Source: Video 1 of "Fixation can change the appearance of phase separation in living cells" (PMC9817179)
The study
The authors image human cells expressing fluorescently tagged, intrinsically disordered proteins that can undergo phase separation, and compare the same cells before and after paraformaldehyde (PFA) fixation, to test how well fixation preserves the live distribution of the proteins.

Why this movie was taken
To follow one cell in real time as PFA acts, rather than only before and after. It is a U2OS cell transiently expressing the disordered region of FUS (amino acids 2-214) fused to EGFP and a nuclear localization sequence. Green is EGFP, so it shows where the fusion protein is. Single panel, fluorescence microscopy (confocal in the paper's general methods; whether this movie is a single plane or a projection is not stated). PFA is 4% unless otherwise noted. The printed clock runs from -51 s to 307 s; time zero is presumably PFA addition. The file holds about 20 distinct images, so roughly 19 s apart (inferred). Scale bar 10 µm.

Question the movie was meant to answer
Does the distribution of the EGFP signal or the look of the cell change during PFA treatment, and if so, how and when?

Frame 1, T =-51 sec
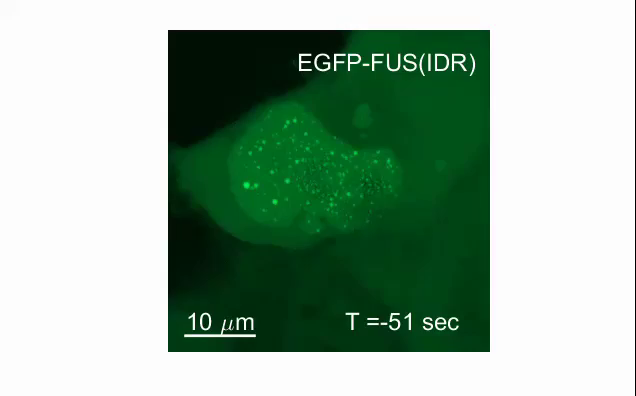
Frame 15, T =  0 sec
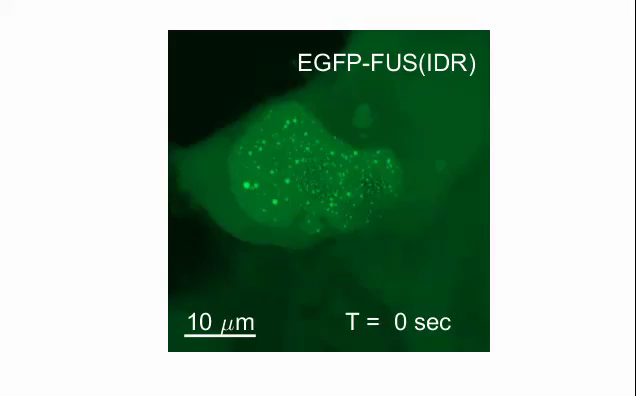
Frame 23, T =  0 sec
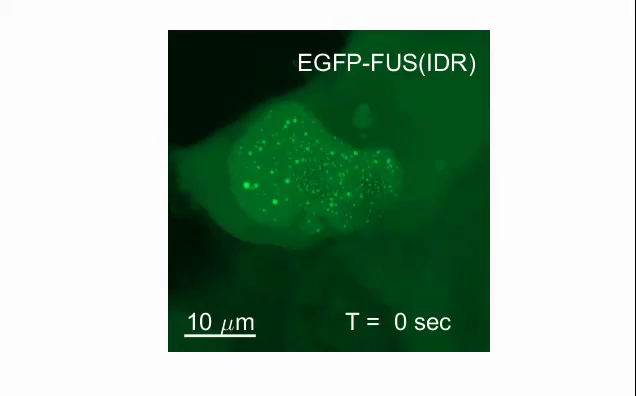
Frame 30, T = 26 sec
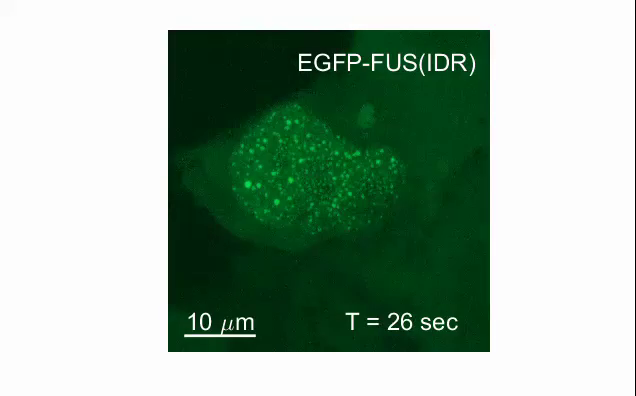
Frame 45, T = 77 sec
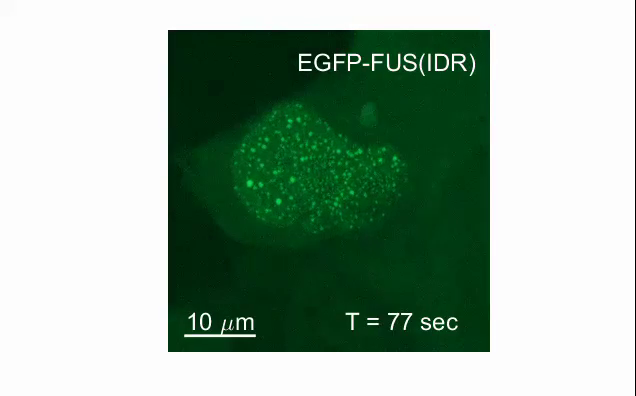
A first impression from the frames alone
Many new FUS puncta appear within one sampling step while the largest old ones stay in place and barely change. Seen: between the 0 s and 26 s readings detectable puncta roughly double (about 77 to 144 in the earlier notes). The brightest live puncta remain at matching positions, several small old puncta gain signal, and the largest changes little. Inference: ordinary growth from a diffuse pool should also feed existing droplets, so adding puncta without clear growth of the largest looks more like PFA stabilising many sub-resolution clusters where they already are, or fresh nucleation. A local crosslink-trapping rate that outpaces diffusion to the big droplets would do this. The alternative is a focal shift, since the picture also becomes crisper and moves by about 0.3 µm, or saturation of the largest punctum on the display.

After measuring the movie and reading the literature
Fixative adds protein spots and enlarges old ones
In the one cell filmed, the number of countable protein spots in the nucleus doubles within one 26-second step after fixative is added, but most spots sit where one was already visible and the old spots, including the largest, become wider and stand out more, so the idea that the large ones stay unchanged does not hold.

The claim was that fixative adds many FUS puncta at once while the largest old ones barely change, which would suggest local freezing of invisible clusters.

Two things speak against it first. The largest puncta do change. Old bright puncta become wider after fixative, from a median sigma of 1.23 to 1.58 pixels, in 85% of 48 puncta, including the largest. The largest also stands out more from its surroundings, 1.52 to 1.99. It looks constant because its display signal stays level while the picture is probably rescaled: the empty corner doubles in grey value and the brightest pixel hardly moves. Second, the three live times are effectively one image, so live fluctuation cannot be measured.

The jump itself is real in the one cell filmed. The count goes from 84 to 168 between 0 and 26 s, at all thresholds and after normalising, and about nine in ten new puncta are found again up to 307 s. The authors plot it from this movie, and 17 EGFP-FUS(IDR) cells show the rise in stills. Their buffer-only control, made with EGFP-EWS(IDR) in 10 cells, shows no significant change.

'New' is too strong for most of them. 100 of 168 puncta sit on a peak already visible live, against about 18 by chance; 57 have no live counterpart. Those may be new, previously too faint, or erased by compression, which smooths the live frame.

Two tests cut both ways. Blurring the fixed frame by 1.1 pixels brings its count down to the live value, so sharpening could have explained the doubling; but live puncta are narrower than fixed ones, the opposite of a blurred live frame. Small puncta seemed to gain proportionally more, but the interval includes no difference (0.96-1.79), choosing puncta by their fixed brightness removes the rank trend, and fitted amplitudes agree within a few percent. I therefore do not claim a size effect.

Seen: more puncta, wider old puncta, lower nuclear background in display units. Untested: cause, transfer of protein, and local trapping. The paper already says that for its EGFP-tagged proteins number, size and contrast all increase, and states the large-unchanged pattern for DsRed2-TAF15(IDR). What is left as new is a per-punctum check in one cell that agrees with the paper. Raw z-stacks at fixed gain, with several live frames before PFA, would be needed to test trapping.

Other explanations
(1) Sub-resolution clusters frozen in place, faster than supply to large droplets (about 12%). For: sites without a clear live peak have slightly raised live signal (0.94 vs -0.76 in a local ring, n=68, p=2e-6). Against: under 2 grey levels in compressed video; the premise of unchanged large droplets fails. Cause not testable here. Even a smaller relative gain in large droplets would fit diffusion-limited uptake (established physics).
(2) Fresh nucleation as the main source (about 20%). For: 57 of 168 without live peak; DsRed2-TAF15 stills. Against: most puncta are on old sites. Depletion around the 8 brightest old droplets undecided: within 9 px, 2 seen vs 4.5 expected at 26 s, 4 vs 4.3 at 102 s, 5 vs 6.5 at 307 s; an excess at 9-14 px (10 vs 5.8) is unexplained.
(3) Focus change alone (about 5%). For: 0.35 µm shift; the sigma 1.1 blur result; the excess shrinks when both frames are blurred (x1.47 at sigma 1.5, x1.45-1.7 at sigma 2). Against: live puncta are narrower than fixed ones, and the paper's stills are maximum z-projections.
(4) Compression hiding faint live puncta (about 25% as an important contributor). For: 33% of blocks in the live lobe nearly featureless, none afterwards. Against: 17-cell stills also rise. Needs raw data.
(5) Rescaling or noise makes the puncta (under 5%): normalised counts rise and puncta persist.
(6) Display saturation of the largest (under 5%): graded peak 244; detector saturation cannot be excluded.

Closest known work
Nearest: PMC9817179 (source, passages and figures opened): same movie, same count jump, and growth of old puncta for EGFP-tagged IDRs; the large-unchanged pattern is stated for DsRed2-TAF15(IDR). Left as new: only the per-punctum pairing and width measurement in this one cell, which agree with the paper.
PMC9934853 (opened, Insight): puncta grow and multiply when fixed inside while outside molecules still move in.
PMC10201523 (passages, review by the same group): fixation changes puncta sizes and numbers.
PMC9122943 (passages): membrane proteins aggregate within about 10 s of glutaraldehyde; different system.
PMC2645674 (passages): binding shorter than about 5 s is lost on formaldehyde fixation; opposite direction.
PMC11116469 (passages): FET proteins form clusters below saturation; makes rival 1 plausible, no fixation test in these passages.

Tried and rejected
Size-dependent gain, which I held in the first draft: withdrawn, since the interval includes 1, reverse selection shows no rank trend, and fitted amplitudes do not differ clearly. Reverse-selected medians (x1.20 to x1.73) still point that way. Focus sharpening: a 1.1 px blur of the fixed frame reproduces the live count, but live puncta are narrower, so rejected as sole cause. Noise: about 90% persistence. Display clipping: none. Rescaling as source of the count: normalised counts rise. Depletion zones: inconclusive. Pre-addition frames as control: one repeated image. Video 2: no fixation. Five searches on fixation or droplet formation and one on FUS clusters gave no size-resolved time course in the titles and openings returned.

